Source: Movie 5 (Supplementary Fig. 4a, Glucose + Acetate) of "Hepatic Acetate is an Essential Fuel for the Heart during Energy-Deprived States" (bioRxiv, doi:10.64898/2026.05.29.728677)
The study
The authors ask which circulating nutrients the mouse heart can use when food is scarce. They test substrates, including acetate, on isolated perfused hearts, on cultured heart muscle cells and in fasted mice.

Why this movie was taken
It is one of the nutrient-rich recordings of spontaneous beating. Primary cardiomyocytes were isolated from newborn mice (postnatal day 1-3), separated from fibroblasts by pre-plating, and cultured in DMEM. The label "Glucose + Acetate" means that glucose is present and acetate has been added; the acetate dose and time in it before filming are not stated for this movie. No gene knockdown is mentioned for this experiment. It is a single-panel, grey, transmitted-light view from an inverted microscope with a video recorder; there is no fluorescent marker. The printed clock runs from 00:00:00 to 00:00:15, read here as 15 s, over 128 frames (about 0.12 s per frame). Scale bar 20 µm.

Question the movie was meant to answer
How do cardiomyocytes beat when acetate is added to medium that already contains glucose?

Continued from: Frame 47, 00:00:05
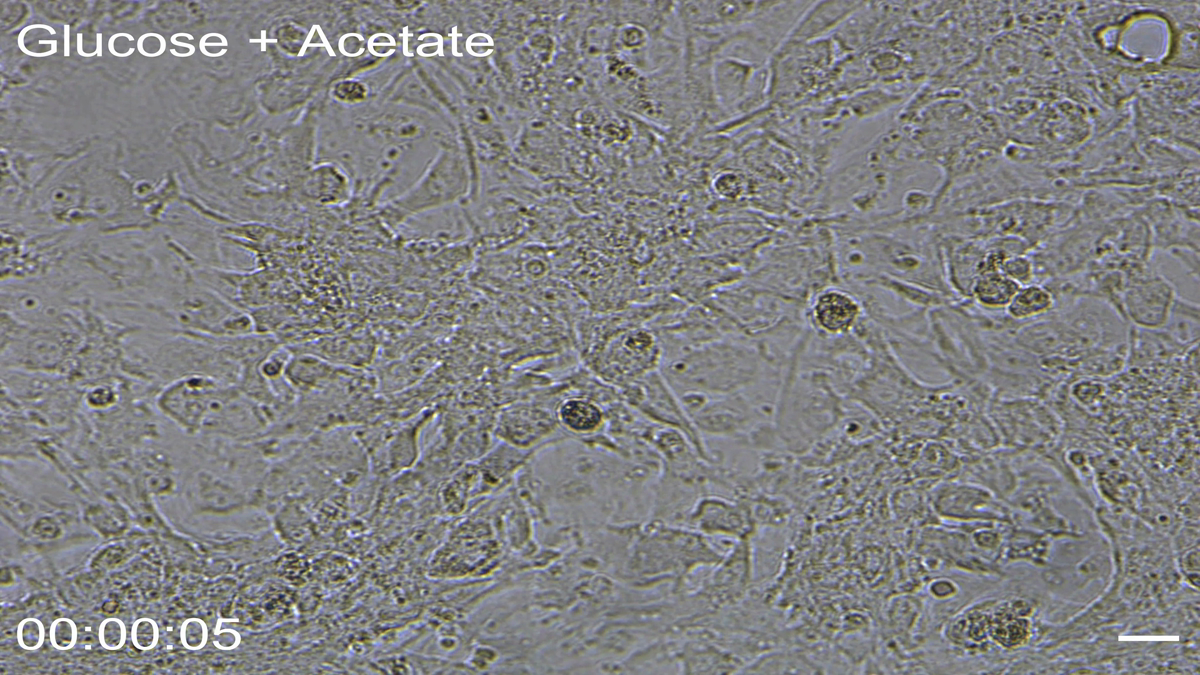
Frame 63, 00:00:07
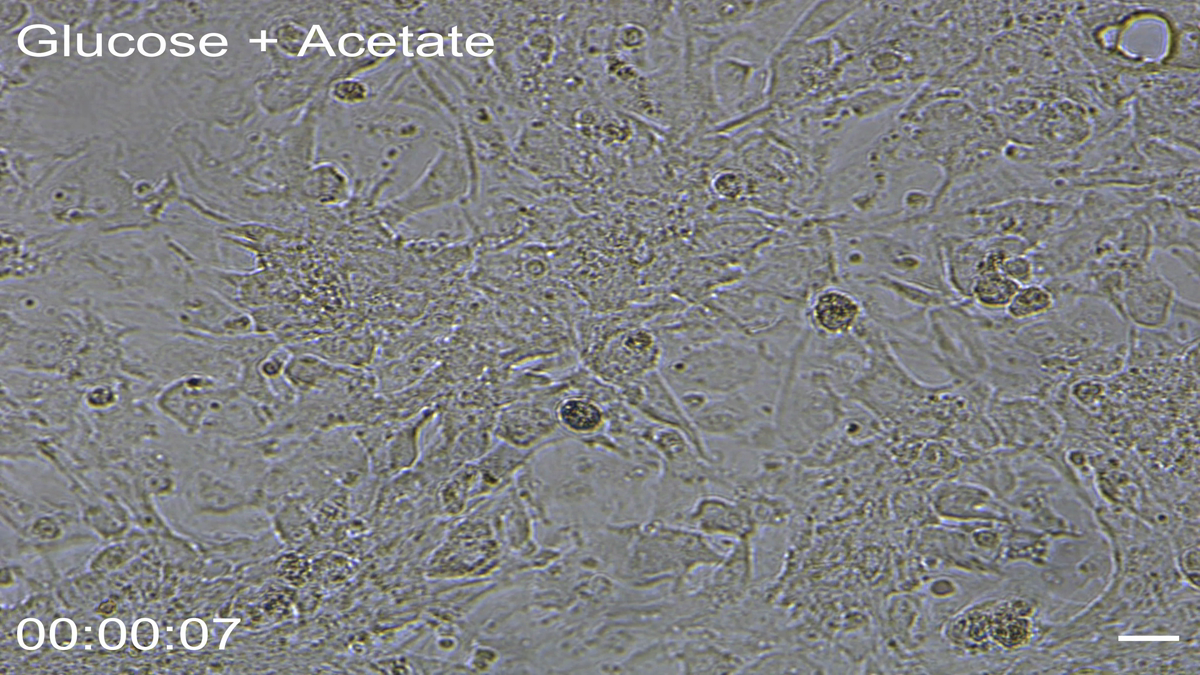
The cardiomyocytes keep beating, but the regions now often shorten in different frames. Twice, around the middle of the interval, the left patch, central band and lower-right patch draw in together by about 1 µm. On other beats the band shortens while the lower-right patch is nearly relaxed, and one frame later the small round cell is drawn in by about 1-2 µm and the angular cell by about 0.5 µm, while the band has let go. Some band movements are only a few tenths of a micrometre.

The left and central tissue behaves as one group, and the lower-right and lower-left tissue as another, offset by less than about 0.1 s. Slow conduction across the flat cells between them, or different contraction speeds, could produce this; the frames cannot show which group leads. If every small movement is a beat, the rate is still near 4 per second. If the smallest are not, it is nearer 2.5, with longer gaps.

All regions still return to full relaxed length, with no creeping shortening, which would suggest calcium overload or ATP-depleted cross-bridges failing to detach. Resting tone therefore looks preserved, but glucose alone could support that.

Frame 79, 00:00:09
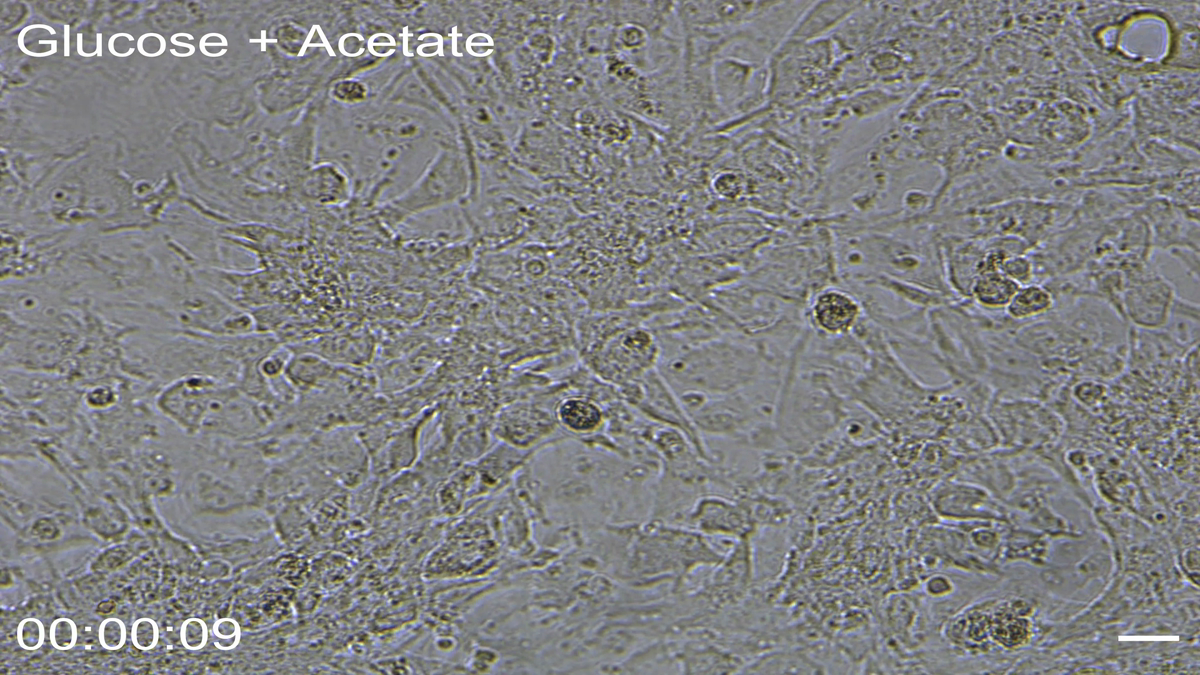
The cardiomyocytes beat repeatedly throughout this interval, with the two groups of tissue still partly out of step. Several times the left patch and central band shorten first in view, and one frame later the lower-right and lower-left cells are drawn in while the band is relaxed or nearly so. Early on, and again late in the interval, all regions pull together by roughly 1 µm. The interval closes with the small round cell about 2.6 µm inward and the angular cell about 1 µm inward, while the left patch and band are only slightly shortened. The dark round cell stays fixed.

Because each region repeatedly makes near-full excursions, the variable agreement is more likely a timing offset between regions than loss of force in one of them. Frames 0.12 s apart sample the rise of one and the fall of the other, which also makes the rate uncertain, between about 2.5 and 4 beats per second.

All regions return fully to rest between beats. The small round cell's relaxed position is creeping outward, as a loosely attached cell would, so its growing swings are a poor gauge of force. Force shows no obvious decline by nine seconds, but no acetate contribution can be separated from glucose.

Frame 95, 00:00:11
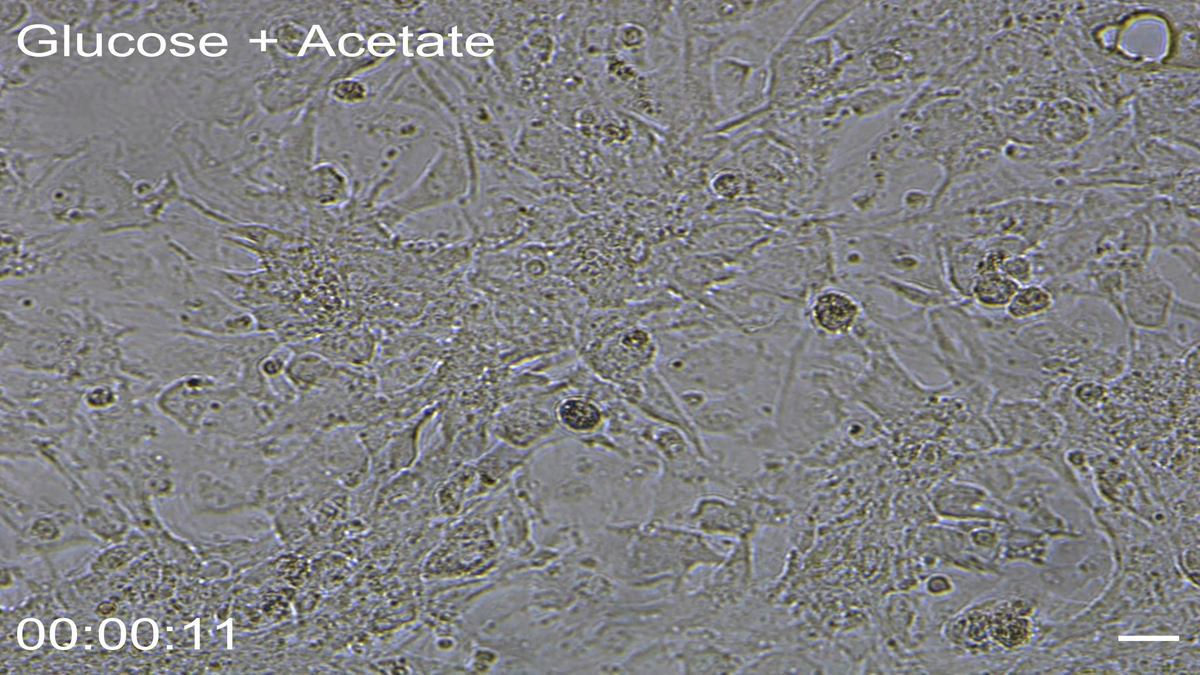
The cardiomyocytes beat throughout this interval, and it ends with a shortening shared by all regions. Early on all pull in together by about 1 µm, then the left and central group and the lower-right and lower-left group again separate: the band shortens, and about 0.12 s later the small round cell is drawn in by about 2-3 µm as the band relaxes. Full shared shortening recurs about a second later and once more at the close, when the angular and small round cells are fully inward and the left patch's edge is drawn in.

Between these beats every region returns to its relaxed position, so lasting contracture from raised calcium or low ATP is unlikely. Offsets of this size suit a small activation delay across the sheet, or slower relaxation in one group, rather than independent pacemakers, since the two groups keep coming back into step without drifting apart. Independent pacemakers with close rates cannot be fully excluded over so short a time.

Beat strength is being maintained, with calcium release and filament activation probably similar each time. The frames give no dependable rate, and maintained shortening with glucose present does not show that acetate is being oxidised.

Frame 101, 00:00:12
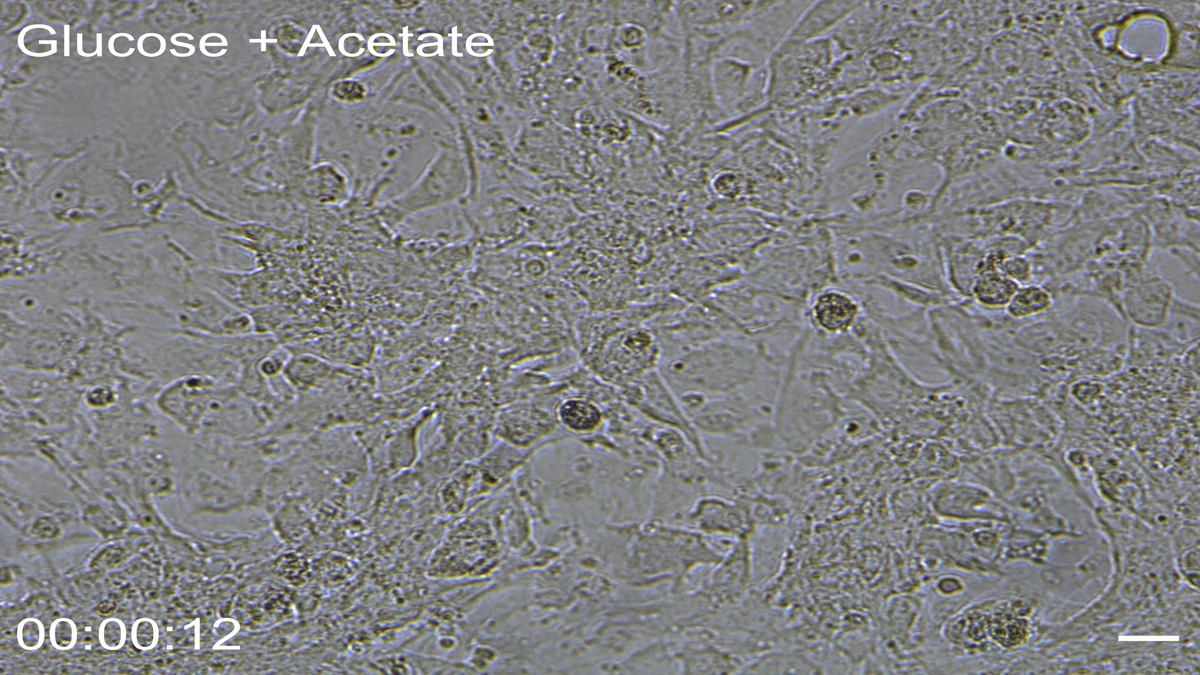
The cardiomyocytes release the contraction that closed the last interval, shorten strongly again, relax, shorten once more and settle near resting length. The small round cell beside the lower-right patch moves outward by about 3 µm, is drawn most of the way back, returns, and then makes less than half that excursion. A round granular cell at the edge of the neighbouring dense patch, near the spindle cells, is pulled about 1 µm into that patch on the same beats and springs back. That patch therefore probably contracts too, pulling opposite to the lower-right one and in step with it, as expected of coupled myocytes.

The left patch and granular-capped cell pull as far on the last beat as on the one before, so only the lower-right tissue seems to fade. That argues against weaker calcium release across the sheet; a lower-right peak falling slightly off the frame would look the same. The shortenings are again about 0.24 s apart, which supports fast beating near 4 per second, if the clock is true, and they end in a rest of at least one frame. Relaxation is nearly complete each time, so calcium clearance keeps pace; which fuel supports it remains unknown.

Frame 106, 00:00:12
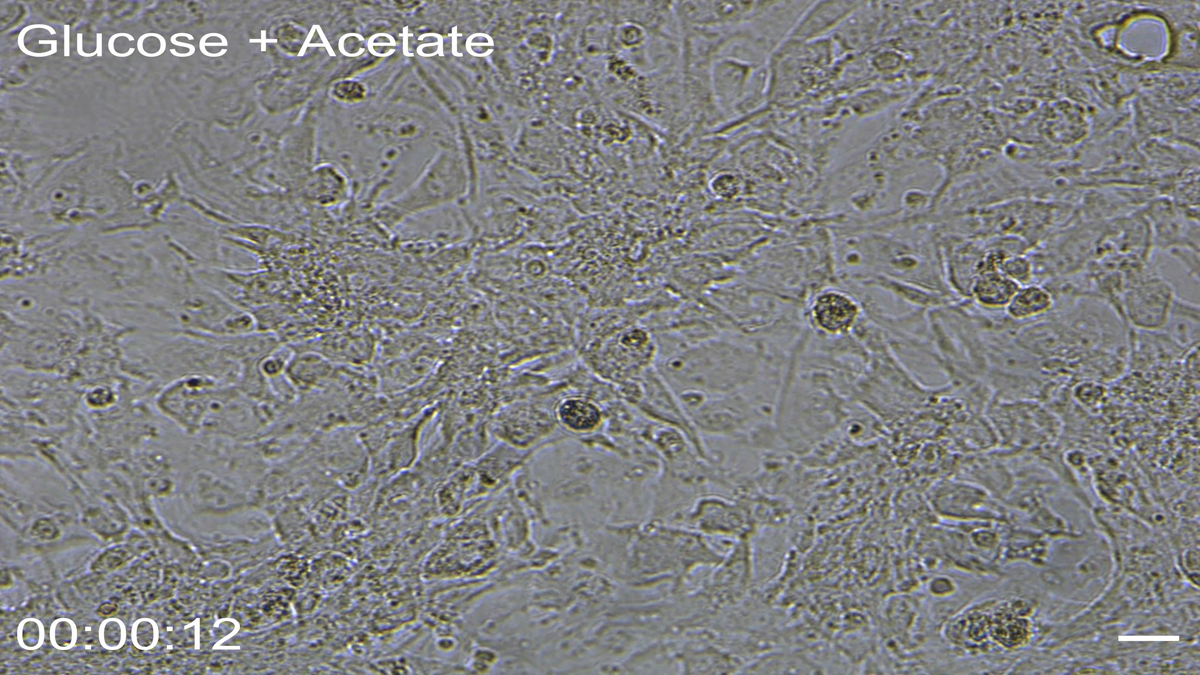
The cardiomyocytes go from near rest to a full shared contraction in three steps. First the lower-right and lower-left cells are drawn in alone, the small round cell by about 2.5 µm and the angular cell by nearly 1 µm, while the left patch and band stay almost relaxed. About 0.24 s later the granular-capped cell, band and left patch shorten by about 1 µm, and the small round cell follows only partly. At the end everything pulls: the small round cell and speck converge by roughly 3 and 1 µm, and the cap and angular cell are each drawn about 1-1.5 µm toward their patches, while the dark round cell stays fixed.

The first step shows that the lower-right group can be seen contracted without the left group as well as the reverse, so neither is simply weaker. A rhythm near 4 per second with a small offset between the groups, sampled at changing phases, would produce this sequence. A beat that failed to spread to the left group remains possible. Contraction remains strong at 12 seconds, with no sign of fatigue, but which fuel supports it is still unresolved.

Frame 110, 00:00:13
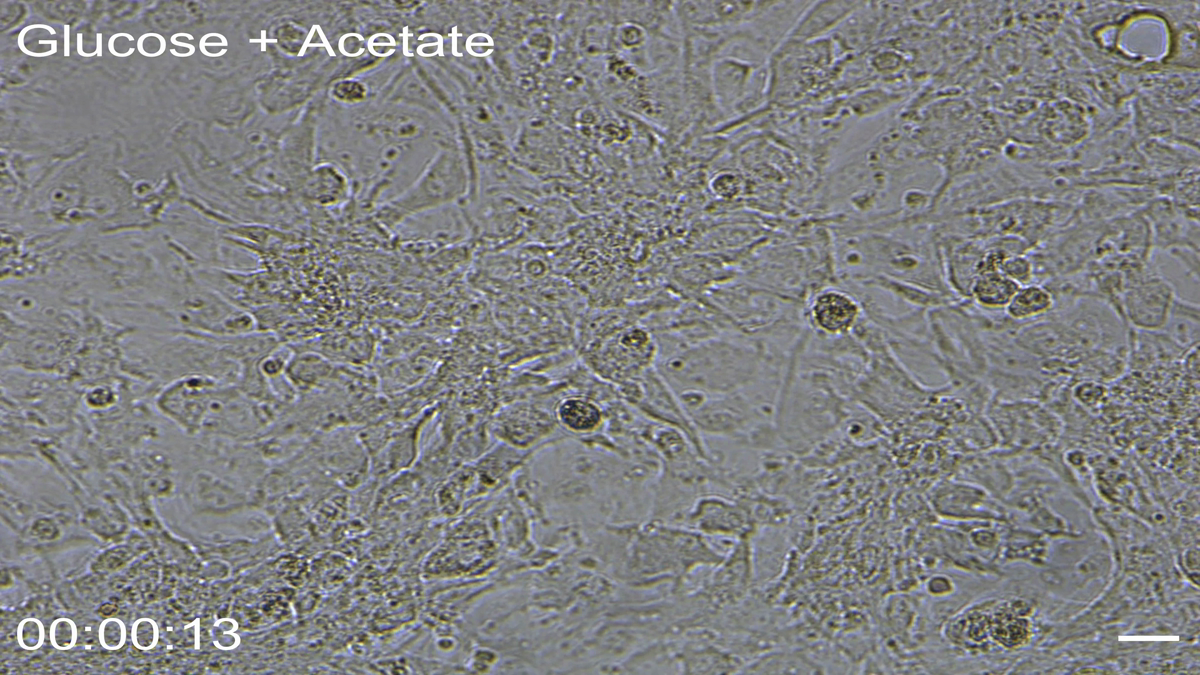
The cardiomyocytes release the previous contraction, shorten, relax fully, then contract strongly again, within about 0.5 s. The small round cell beside the lower-right patch springs out by about 3 µm, comes back only about 1.5 µm, returns, and is then drawn in by nearly 4 µm. The speck opposite converges in step, and the round granular cell is tugged up to about 1 µm into the neighbouring dense patch on the same beats, again suggesting coupling.

The left patch, band and granular-capped cell pull equally on both beats, by about 1.1-1.4 µm, so the full, weak, full sequence belongs to the lower-right tissue only. Shortenings about 0.24 s apart still fit roughly 4 beats per second. The lower-right peak may simply have been caught off-frame on the middle beat, or its cells released less calcium, perhaps because their sarcoplasmic reticulum had not fully refilled; the even beat elsewhere argues against a sheet-wide failure to refill. The small round cell also sits loosely, so its nearly 4 µm swing overstates the change in force. The strong recovery argues against failing energy supply, but not for acetate over glucose.

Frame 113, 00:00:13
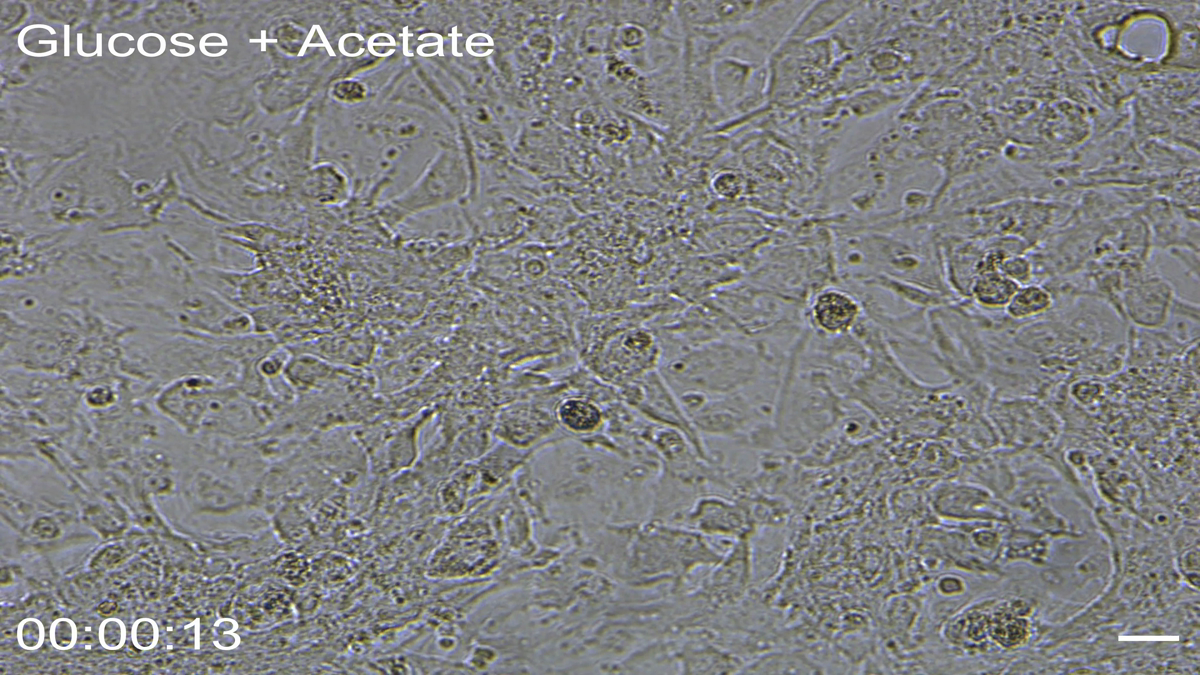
The cardiomyocytes release the strong contraction, shorten again and relax to nearly the same length, all within about 0.36 s. The small round cell beside the lower-right patch springs out by 3-4 µm, is drawn back about 2 µm, then returns. The speck opposite moves about 1 µm on the same beats, and the round granular cell is pulled about as far into the neighbouring dense patch as before. The left patch draws in its edge as far as on the previous beat, and its granules end more spread out.

By the small round cell alone, the last four shortenings, about 0.24 s apart, read strong, weak, strong, intermediate, which could be mechanical alternans from a sarcoplasmic reticulum that refills only partly between quick beats. The left patch and granular-capped cell show no such variation, and here the speck is pulled back almost fully while the round cell is not. A sheet-wide alternans is therefore unlikely; local alternans, or slightly different phases of the same beat, remain. Full release after both beats shows that calcium removal keeps pace, with glucose or acetate equally able to pay for it.

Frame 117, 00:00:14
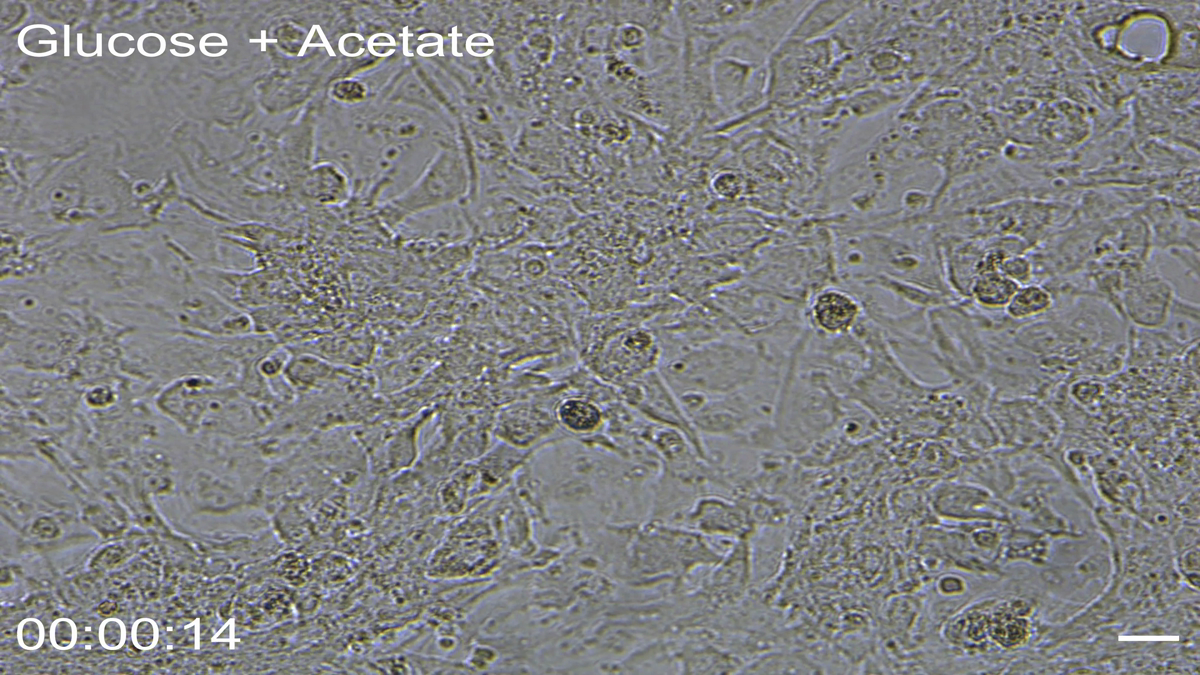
The cardiomyocytes start relaxed, shorten, recover, shorten more fully and relax again within about 0.5 s. At the first shortening the granular-capped cell is drawn about 1 µm toward the central band and the left patch draws in its edge, while the angular cell moves about 0.6 µm and the small round cell about 1 µm. At the second, the cap moves about 1.5 µm, the angular cell about 1 µm and the small round cell about 3 µm. Each returns by the end, while the dark round cell stays fixed.

Both are clear shared beats, about 0.24 s apart. The weaker one follows an intermediate one, so strict strong-weak alternans looks unlikely even in the lower-right tissue. Beats near 4 per second caught at different phases, with slight interval variation, would fit, although unequal calcium release remains possible. The lower-right and lower-left cells fall short together, as they have on earlier beats, which suggests that these two regions share their timing and differ slightly from the left and central tissue.

Full recovery near 14 seconds shows that calcium clearance and cross-bridge detachment still keep pace, without revealing whether acetate contributes.

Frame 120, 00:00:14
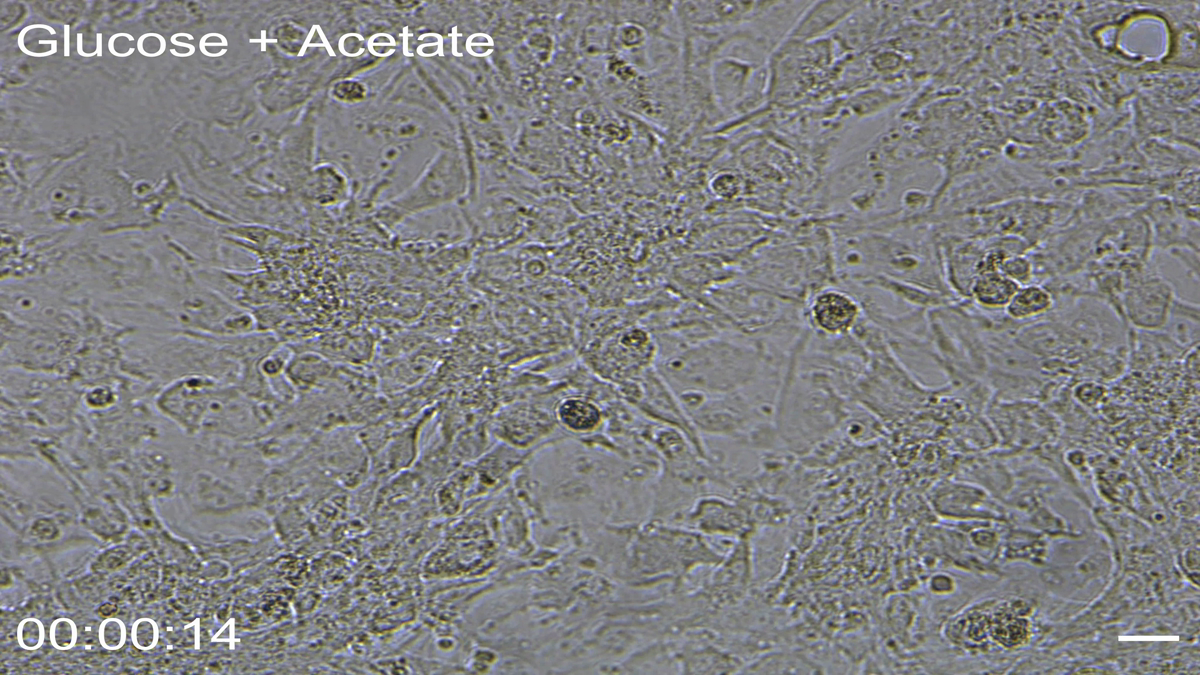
The cardiomyocytes begin relaxed and fit two shortenings, with a clear release between them, into about 0.36 s, ending contracted. At each shortening the granular-capped cell is drawn about 1.3 µm toward the central band and the left patch draws in equally. The angular cell moves about 0.8 µm, then 1.2 µm, toward the lower-left patch. The dark round cell stays fixed. The small round cell beside the lower-right patch is drawn in by about 1.5 µm on the first beat and more than 3 µm on the second, and the round granular cell again goes into the neighbouring dense patch, so the pull is shared.

The two pulls are nearly equal in the left and central tissue but not in the lower-right, and they lie about 0.24 s apart. This suits roughly 4 beats per second with similar calcium release per beat in the left and central cells. The lower-right and lower-left cells either vary in strength or are caught at a different phase; two frames per cycle could also still disguise the true rate.

Contraction is still strong near the end of the recording, but glucose alone could support it.

